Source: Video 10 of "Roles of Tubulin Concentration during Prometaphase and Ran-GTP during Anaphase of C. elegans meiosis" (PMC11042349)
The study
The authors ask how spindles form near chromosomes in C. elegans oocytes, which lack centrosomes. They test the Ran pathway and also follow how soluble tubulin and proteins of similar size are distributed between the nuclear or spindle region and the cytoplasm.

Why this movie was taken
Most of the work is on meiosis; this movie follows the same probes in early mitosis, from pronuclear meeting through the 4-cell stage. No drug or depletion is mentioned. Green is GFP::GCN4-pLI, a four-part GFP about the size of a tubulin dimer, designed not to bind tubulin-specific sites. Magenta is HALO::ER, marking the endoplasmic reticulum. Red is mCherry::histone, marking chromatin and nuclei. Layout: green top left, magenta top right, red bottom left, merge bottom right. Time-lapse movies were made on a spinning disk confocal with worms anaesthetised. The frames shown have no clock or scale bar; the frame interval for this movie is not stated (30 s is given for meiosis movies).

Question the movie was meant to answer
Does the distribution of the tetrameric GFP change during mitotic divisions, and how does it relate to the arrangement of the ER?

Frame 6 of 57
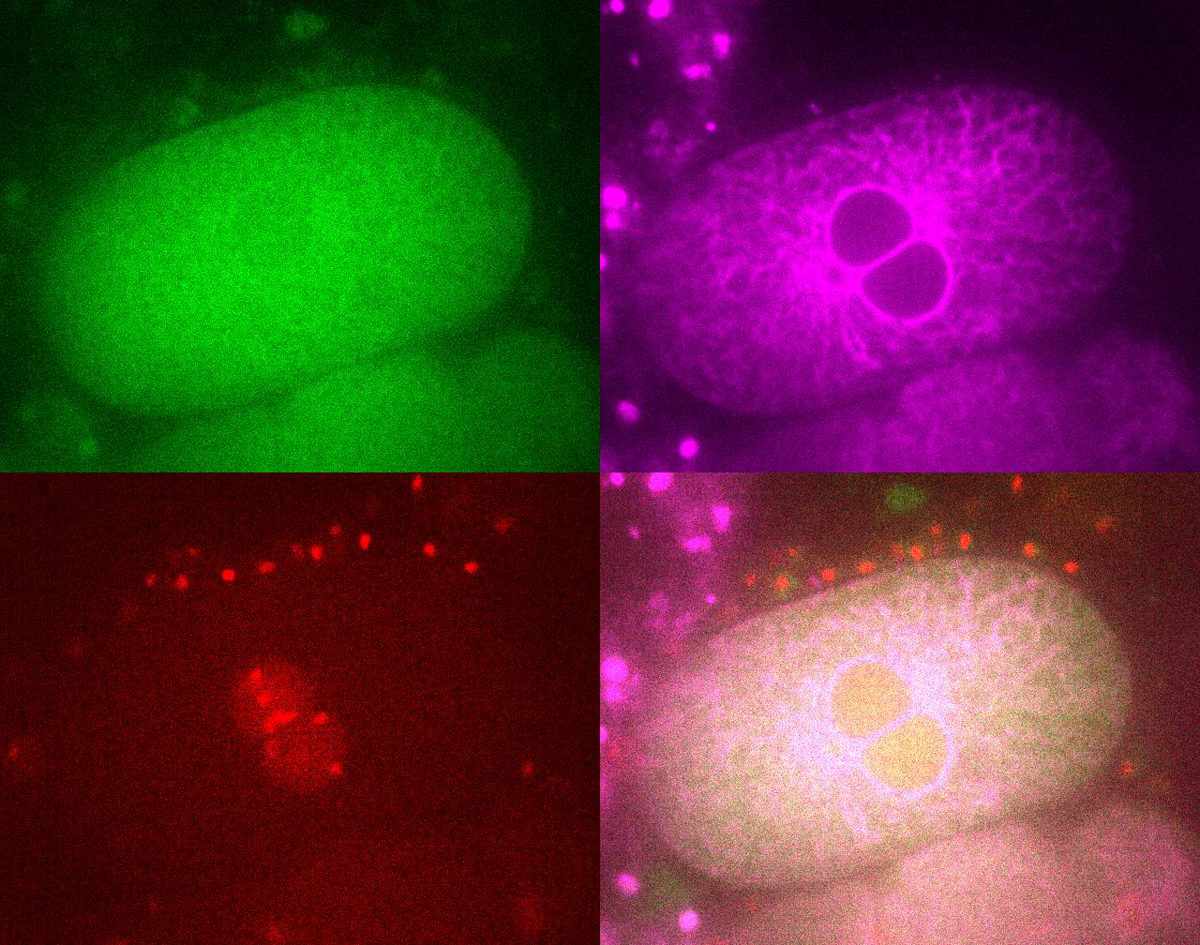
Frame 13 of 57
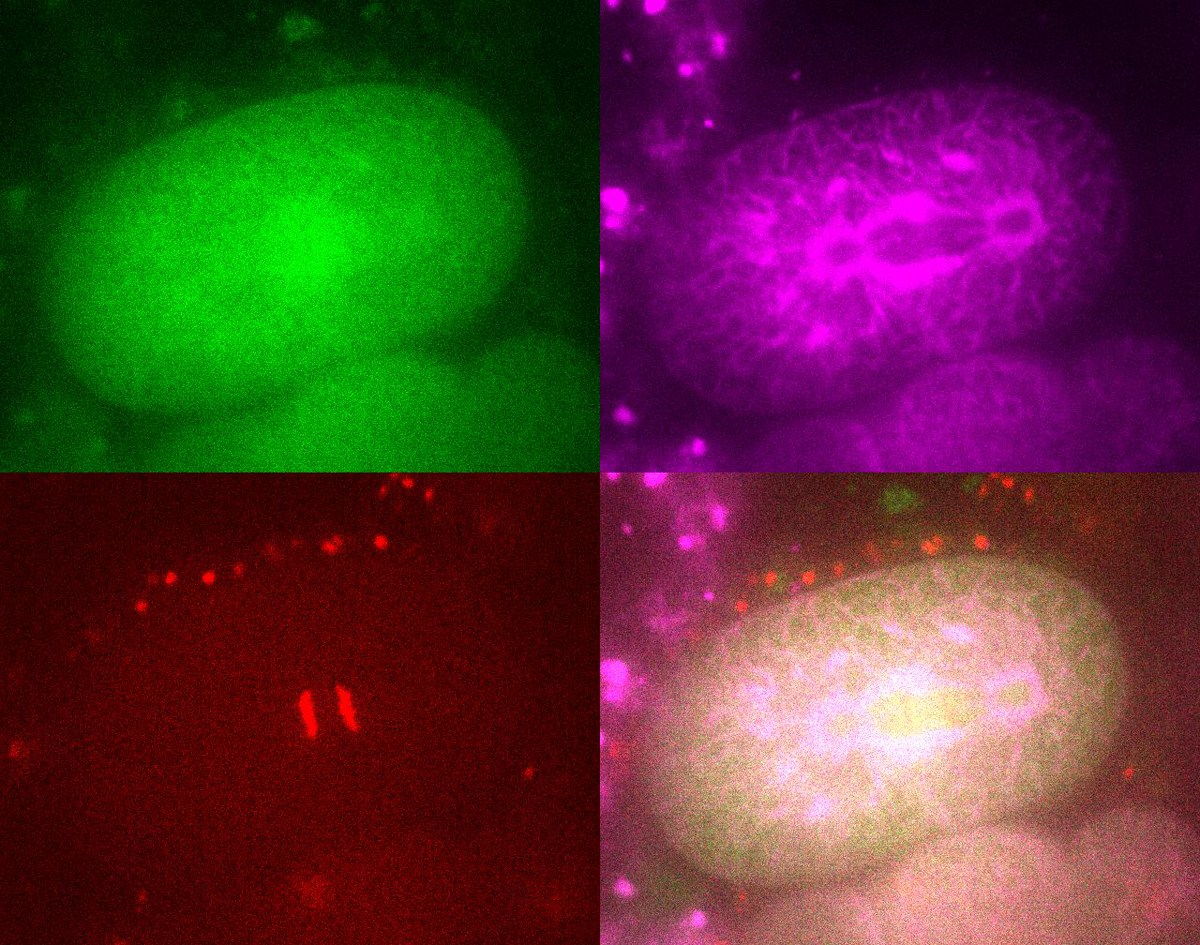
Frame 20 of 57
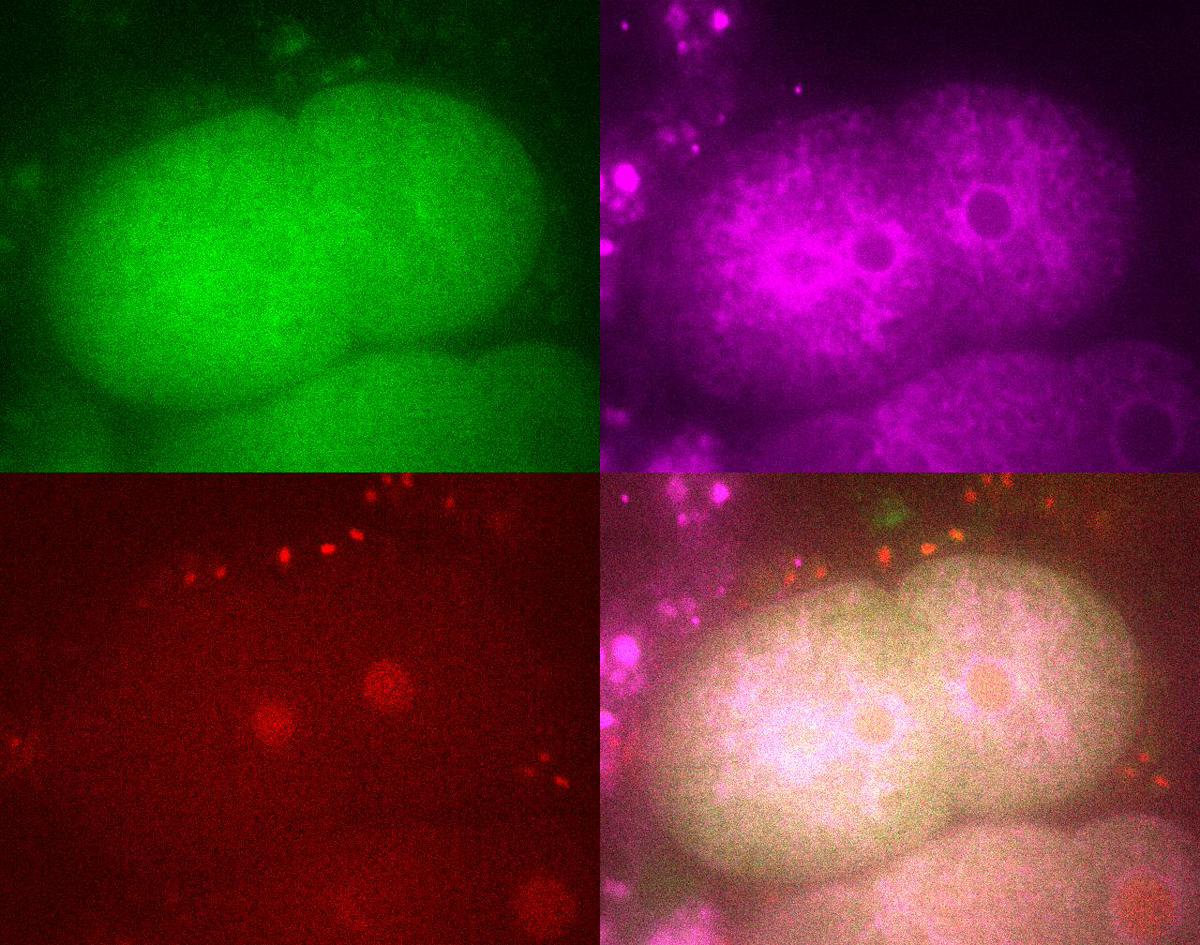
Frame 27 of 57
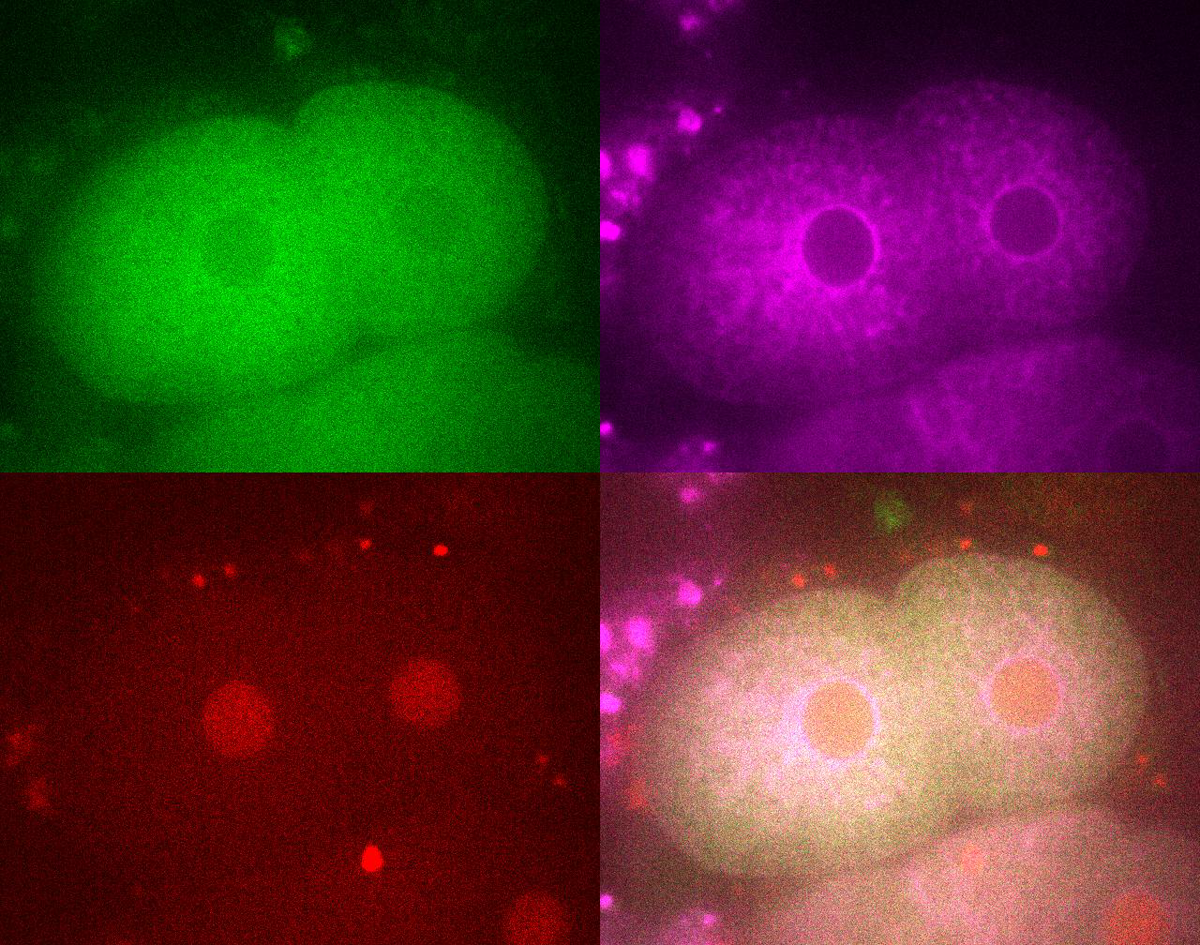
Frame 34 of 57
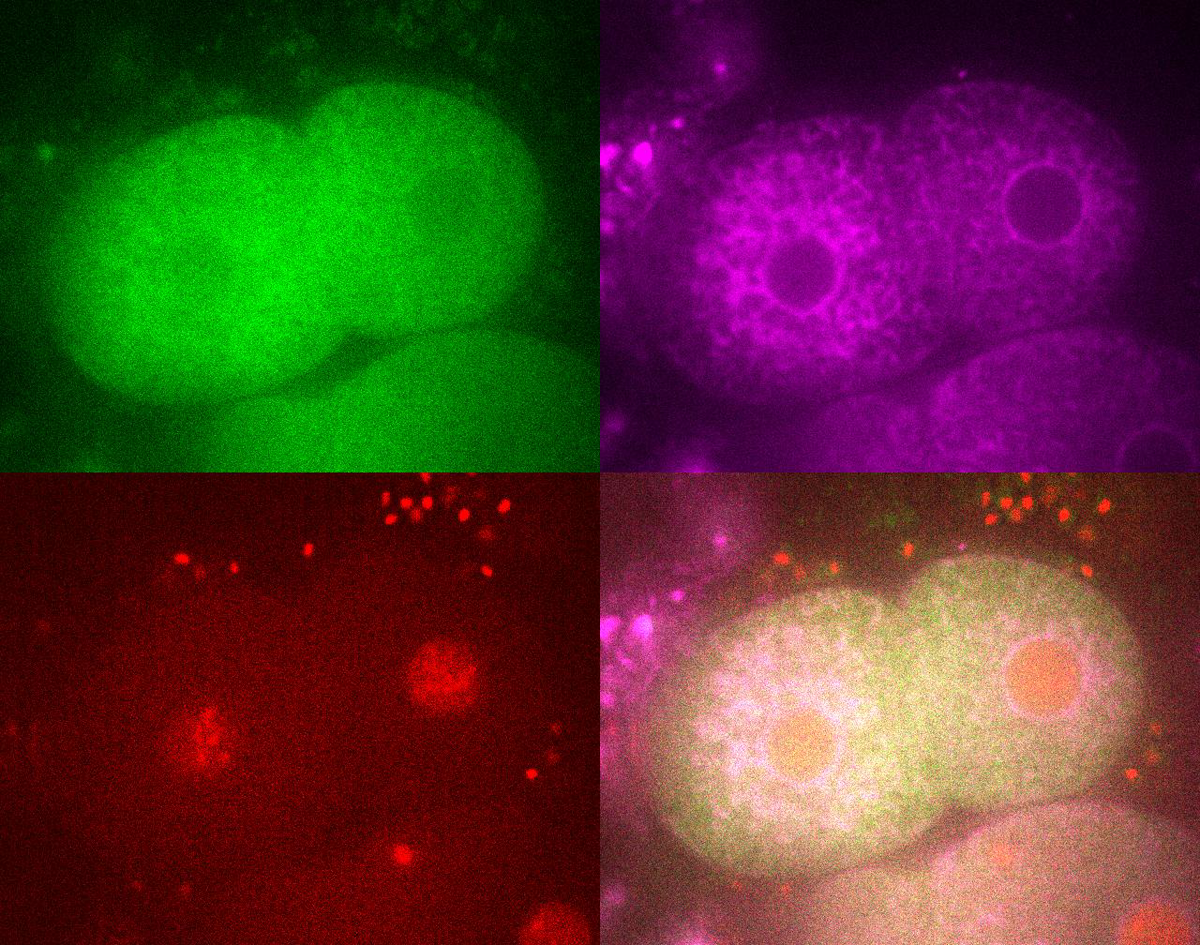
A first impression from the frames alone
The tetrameric GFP deficit closes while free histone still fills the nucleus, as if permeability is lost in two steps. Frames: GFP contrast fades by frame 6 in the zygote, by 36 in AB and by 41 in P1, with the histone haze still present; in P1, GFP is already slightly above the cytoplasm at 42. The haze then falls and GFP jumps while the ER rim still looks closed. Inference: a slow pore-level leak may precede abrupt permeabilisation, so soluble proteins of tubulin-dimer size could enter before the usual histone-loss marker. Ongoing histone import or chromatin retention could hide the same leak.

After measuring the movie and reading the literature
GFP enters before histone leaves, one worm embryo
In one filmed worm embryo, an inert tubulin-sized protein began entering all four dividing nuclei while most of the loose histone was still inside, but only one nucleus showed a clear slow leak followed by a sudden opening.

What is missing comes first. The movie has no pore marker, no inert nuclear probe, no z-stack and only one well-framed embryo, so the cause cannot be tested. The one informative second movie, an oocyte in meiosis, shows the opposite order, as does the authors' average of ten.

Before an embryo cell divides, its nucleus must stop keeping tubulin out. Opening is commonly dated by when loose histone leaks out. This movie also follows a tetrameric GFP about the size of a tubulin dimer, so it can show whether things get in before histone gets out.

They do here. In the posterior cell P1, nuclear GFP sits at 0.917 +/- 0.015 of nearby cytoplasm, then goes through 0.977, 0.986, 1.021 and 1.077 in frames 39-42 while histone haze stays at 88-90. In frame 43 haze falls to 39 and GFP jumps to 1.27. Frame 39 is marginal against sham spots, which wander by about 0.05; frames 41-42 are clear. One pronucleus has GFP above baseline for one frame with 97% of haze left. In AB and the other pronucleus, GFP reaches parity with 83-89% left, so histone may already have begun to go. The count is thus 4 of 4 for entry while most histone remains, 2 of 4 for entry before appreciable histone loss, and 1 of 4 for a slow phase and then a jump. A nucleus in a neighbouring embryo is consistent but poorly framed.

Focus does not explain P1: its radius is steady and ER contrast deepens as GFP contrast vanishes. Histone signal doubles earlier without raising GFP, excluding bleed-through. AB is weaker, with a focus shift and a reference that falls about 5%.

A leak through partly dismantled pores is the leading explanation. In zygotes some pore proteins leave long before histone does. But one accelerating opening, with import or binding delaying histone loss, fits three of four nuclei as well. Probe size or charge alone cannot set the order, since the same probes reverse in oocytes; why they reverse is unknown.

The paper uses this movie to link GFP concentration with ER shape and plots no mitotic time course in the figures viewed (4, 5, 7, 8). Early prophase leakiness is known in chicken cells and Dictyostelium. The nearest worm study scored opening by histone alone. What is left is a new case of a known kind and a caution about that marker. Fast imaging of an inert nuclear probe, this GFP and a pore protein in several embryos would decide.

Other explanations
1. One accelerating opening with histone as a lagging reporter, buffered by import or weak binding (about 0.45; overlaps with the leak model). For: 3 of 4 nuclei look like one acceleration. Against: P1's slow phase and one-frame jump.
2. Charge: GFP tetramer is -28 and histone basic, so they may cross the same holes at different speeds (about 0.2). For: charge variants enter late in oocytes. Against: the same two probes go in the other order in oocytes.
3. Change in export or in nucleus/cytoplasm partitioning without new holes (about 0.15). Untested; ratios above 1 do require partitioning such as volume exclusion.
4. Focus: below 0.05 for P1; a real contributor in AB at 33-35.
5. Red bleed-through: below 0.02.
6. Falling cytoplasmic reference from ER crowding: minor. In AB the annulus falls about 5% from 34 to 36, roughly half of the ratio change, while nuclear GFP rises 161 to 169. In P1 the annulus relative to the embryo is flat over 39-42.

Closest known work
Nearest: PMC10355831 (opened, passages and results section). C. elegans zygote pores come apart stepwise; permeability is scored by free mCherry::histone, and the first step is reported not to affect the barrier. Same organism and stage. Left as new: an inert inward probe that rises before histone falls, and P1/AB nuclei.
PMC8823707 (opened): chicken DT40 cells lose barrier function in prophase before lamina breakdown, citing Lenart 2003 and Dultz 2008. Same kind of event; other species, with an outward NLS reporter.
PMC10216430 (opened, passages): Dictyostelium permeabilisation begins in prophase with partial pore loss; outward reporter.
PMC11042349 and PMC11222656 (opened): same probes in oocytes, histone first.
Hayashi 2012, Lenart 2003 and Dultz 2008 were not available in the searches and were not read; Hayashi 2012 follows tubulin in C. elegans embryos and could already contain the order.

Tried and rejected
Defocus, bleed-through, reference choice, chromatin displacement and shading were tested and do not explain P1. Localised entry at one side was looked for and not seen. The oocyte movie did not repeat the order. Neighbour nucleus frames 36-43 track a different, border-adjacent nucleus and were dropped. My first wording that all nuclei lead histone loss was narrowed, since AB and one pronucleus had already lost 11-17% of haze.

